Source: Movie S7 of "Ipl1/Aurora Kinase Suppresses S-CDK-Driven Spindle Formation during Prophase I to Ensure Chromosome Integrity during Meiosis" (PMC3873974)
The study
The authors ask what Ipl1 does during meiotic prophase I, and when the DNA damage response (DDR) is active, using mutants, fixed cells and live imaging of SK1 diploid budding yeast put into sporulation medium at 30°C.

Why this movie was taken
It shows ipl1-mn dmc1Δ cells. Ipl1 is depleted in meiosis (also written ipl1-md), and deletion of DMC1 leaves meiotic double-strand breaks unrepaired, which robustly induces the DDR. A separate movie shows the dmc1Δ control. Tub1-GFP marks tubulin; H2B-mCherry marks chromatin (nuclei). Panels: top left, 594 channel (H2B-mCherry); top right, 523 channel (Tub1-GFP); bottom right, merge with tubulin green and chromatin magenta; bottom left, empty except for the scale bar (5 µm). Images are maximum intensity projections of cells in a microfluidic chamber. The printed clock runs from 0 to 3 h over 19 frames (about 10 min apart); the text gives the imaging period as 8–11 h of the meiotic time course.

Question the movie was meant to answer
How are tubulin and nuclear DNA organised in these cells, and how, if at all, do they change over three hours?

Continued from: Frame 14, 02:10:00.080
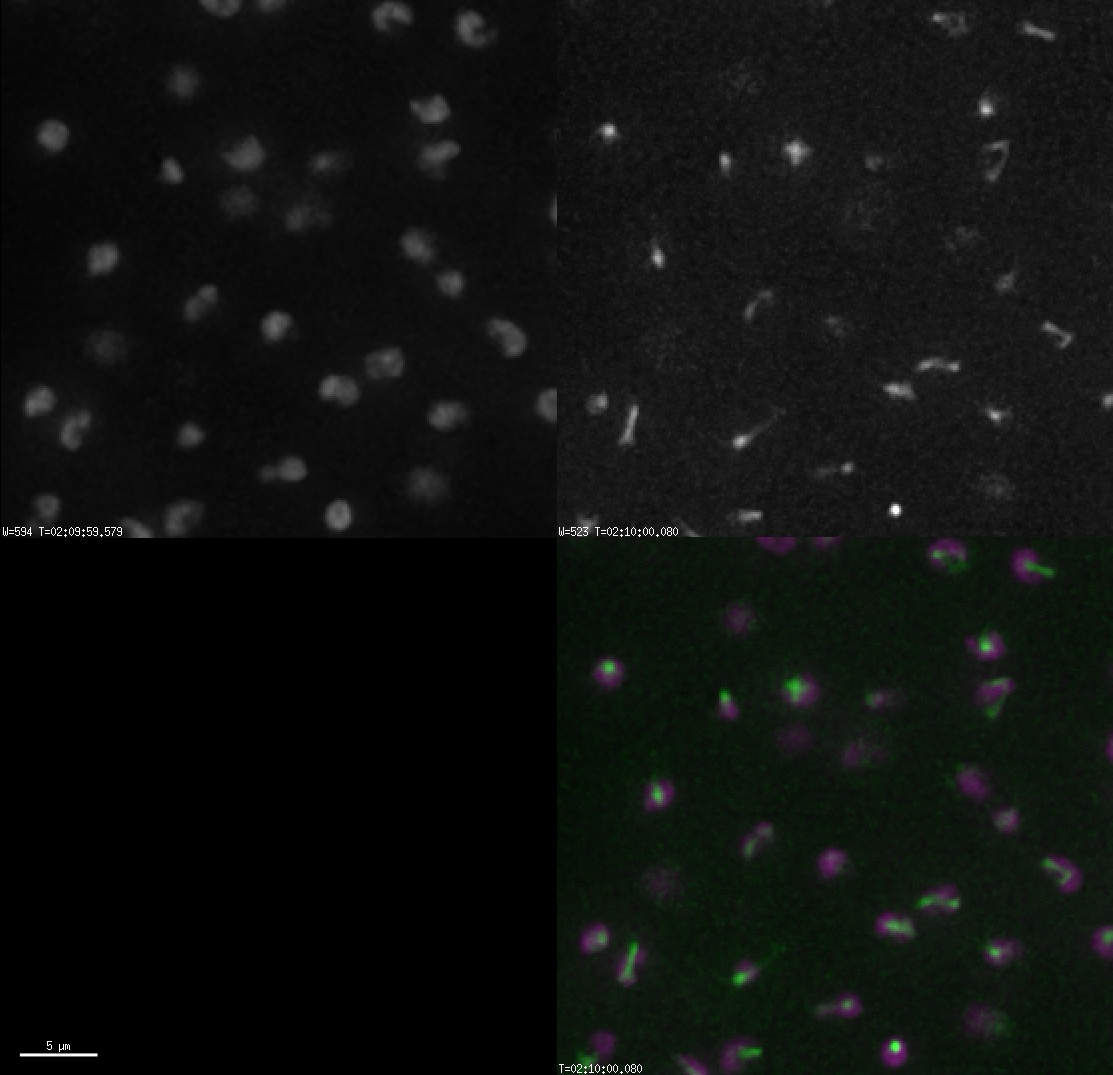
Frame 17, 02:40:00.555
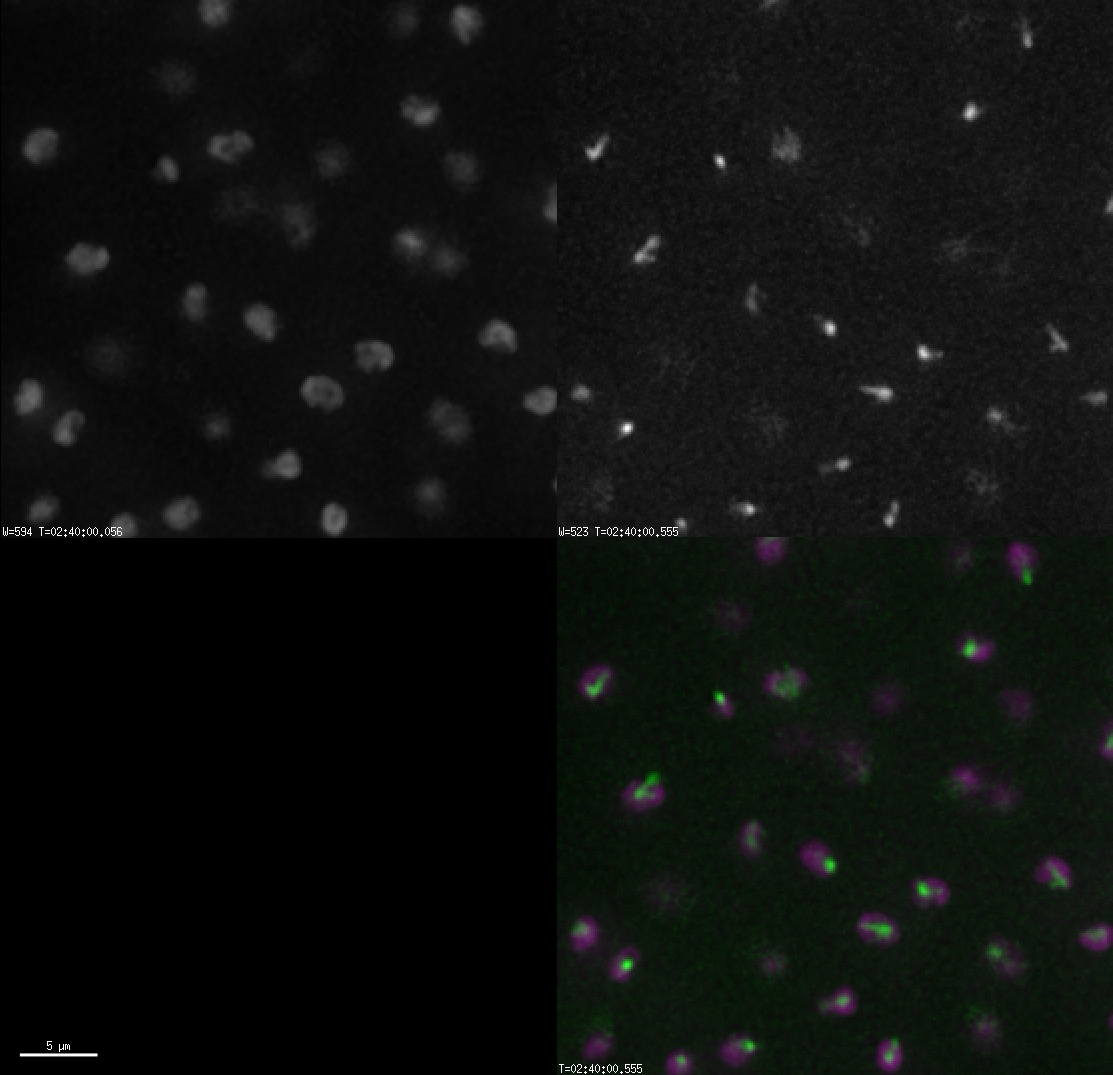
The arrays keep assembling and collapsing out of step with one another, and the chromatin still does not divide. The clearest case is a nucleus that stays fairly sharp: its tubulin is hazy at 130 min, focused at 140, hazy at 150 and a bright focus at its edge at 160. Repeated loss and recovery within 10 min strengthens the case for microtubule turnover over a change in depth.

Another cell goes from a diffuse array to an intense focus at 150 min, then to a fan of short bundles across a broadened nucleus. A straight bar shortens stepwise to a compact focus, while a focus elsewhere becomes a loop with a projecting knob, then an angled bundle overshooting a lobed nucleus. Bundles probably splay and regroup around SPBs, unlike a stable metaphase spindle.

The chromatin outposts retract. The small lobe draws in until its tip is only about 1.6 µm from the main mass at 150 min, its neck thickened, with a bright tubulin focus in the main mass and weaker tubulin in the lobe. The nucleus with the separate patch is probably the one that reappears in focus at 140 min as a single compact mass, so the patch had not been segregated. The long-tailed array has faded, but its nucleus blurred too, so disassembly is uncertain there.

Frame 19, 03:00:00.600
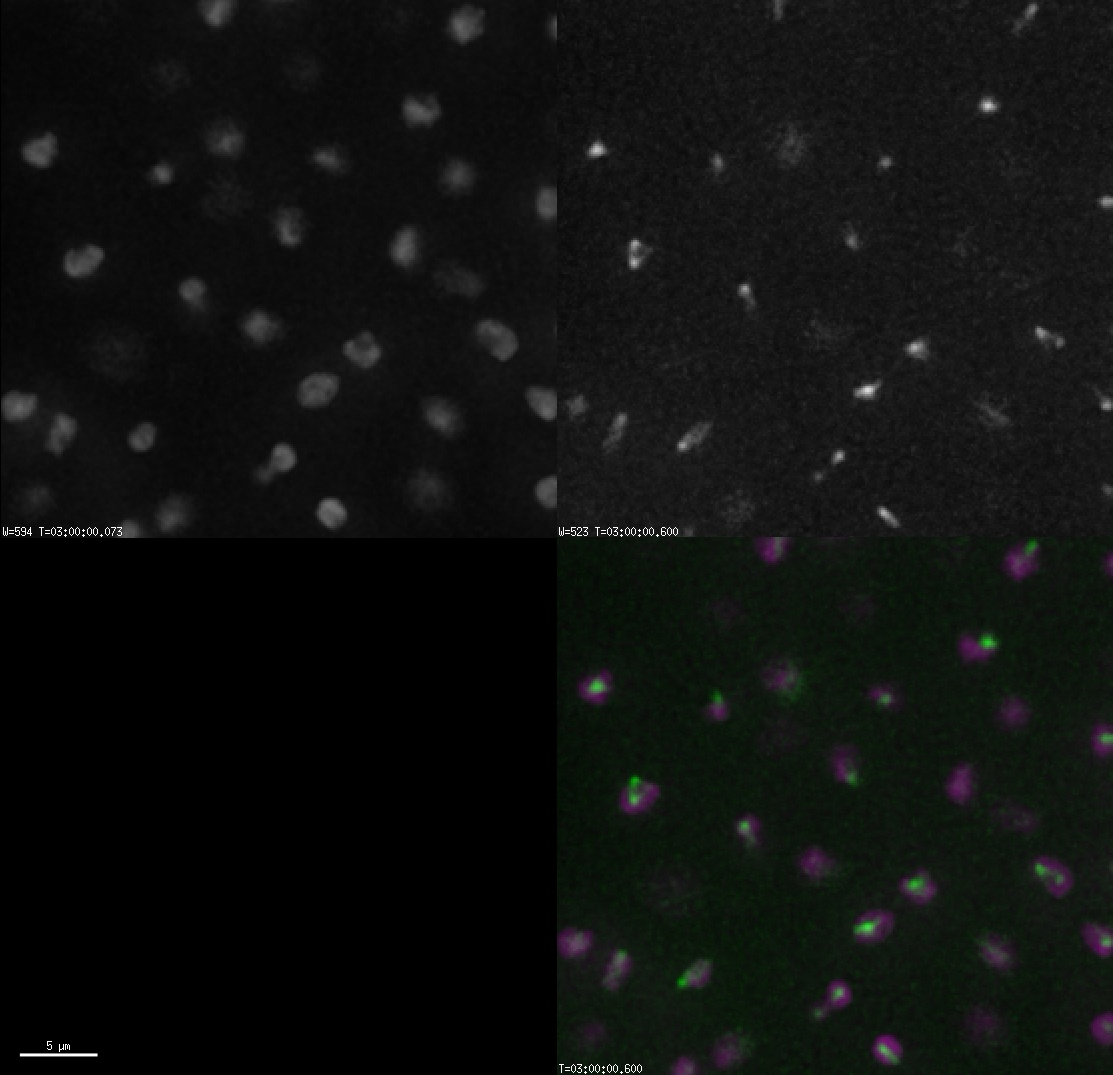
After three hours the cells are still building and dismantling arrays without completing a division. One array goes from a tailed focus to a curved hook around its nucleus and back to a short, bright array, a 20 min excursion. Another passes from a branched bundle to a focus and then to a bent array along its broadened nucleus. A focus held for 20 min extends to about 2.5 µm within 10 min as its nucleus elongates, while an intense focus elsewhere fades to haze, though its softer nucleus means depth may contribute.

The small chromatin lobe stretches out again, its tip about 2.3 µm from the main mass. One tubulin focus lies in the main mass and a fainter one in the lobe, nearly 2 µm apart with little tubulin between. These are probably separated SPBs, which supports an unstable spindle here, but the chromatin remains connected.

Overall, nuclei that stretch or part but never complete division fit a lasting DDR arrest of the meiotic programme. In the paper's dmc1Δ movie, nearly all nuclei keep one compact tubulin focus for 2 h, so the extended arrays here depend on losing Ipl1. In other studies, Ipl1-depleted cells assemble spindles already in prophase (PMC5733479), which makes premature, unstable spindles the likeliest reading.

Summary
Microtubules nucleated by spindle pole bodies (SPBs) exert force on a nucleus that stays enclosed, so array shape and chromatin shape are linked. In a dmc1Δ prophase arrest, one expects unseparated SPBs and no spindle, and the paper's dmc1Δ movie shows compact foci in nearly all nuclei. Here, with Ipl1 also depleted, about half the arrays were bars longer than 2 µm along elongated, lobed chromatin at 0 h, probably premature spindles in large part. Arrays then shortened, regrew, bent and branched out of step between cells. At least four nuclei drew out into two, mostly unequal, chromatin masses about 2–3.4 µm apart, at times between 10 min and 2 h, and then became single again. Around 1 h 40 min some cells lost their compact focus; some regained it by 1 h 50 min and lost it again by 2 h, probably through depolymerisation and regrowth, although changes in depth contribute. Complete excursions took about 20 min. By 3 h foci and short or irregular arrays outnumbered long bars, and most nuclei were compact. No nucleus completed a lasting division, consistent with continued DDR arrest despite active microtubule remodelling.

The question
The movie answers the descriptive question largely, but the mechanism only partly. Tubulin forms foci, bars or bent, branched arrays, and individual cells switch reversibly between these forms. The frame at 0 h shows the bars; 10 min, a dumbbell nucleus on a bar, single again by 30 min; 1 h 10 min, restored bars; 1 h 40 min, lost foci and two split nuclei; 2 h 10 min, triangular and angled arrays; 3 h, mainly short arrays and undivided chromatin. Nuclear DNA is mostly one mass, which arrays stretch and sometimes part transiently. Without an SPB marker, bipolar spindles cannot be firmly separated from one-pole or cytoplasmic bundles, and drifting focus limits judgements of loss. Compact foci in dmc1Δ alone tie the extended arrays to Ipl1 depletion; other studies also find spindles in prophase without Ipl1 (PMC5733479).

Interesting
1. Long bars become rarer: arrays over 2 µm fall from 15 of 29 at 0 h to 4 of 18 at 3 h, mostly within the first 20–40 min and again near the end. Premature spindles may fail as SPB cohesion, kinase activity or tubulin supply changes. I am fairly confident of the trend in this field, less of its cause: bleaching, light stress and depth could contribute, and in the ndt80Δ ipl1-md movie long bars do not become rarer. Count 3D array lengths with an SPB marker, comparing unilluminated cells fixed at matching times.

2. Arrays extend and collapse within about 10–20 min, independently in neighbouring cells. This may reflect weak chromosome attachment or unbalanced motor forces rather than a shared cell-cycle signal. I am confident of the reversibility, but not of regular oscillation. Image SPBs and kinetochores every 30–60 s, with motor mutants.

3. Chromatin parts and rejoins. One small lobe shoots out by 1 h 50 min, draws in by 2 h 30 min and extends again by 3 h, ending with a tubulin focus in each part; the paper's single-cell movie of the same genotype also shows two masses that fuse and part again. Separated SPBs may push or pull a few chromosomes into an envelope protrusion that recoils when the array shortens. I am confident of the reunion, tentative about the mechanism. Label SPBs, the nuclear envelope and individual centromeres, then depolymerise microtubules to see whether the lobes retract.

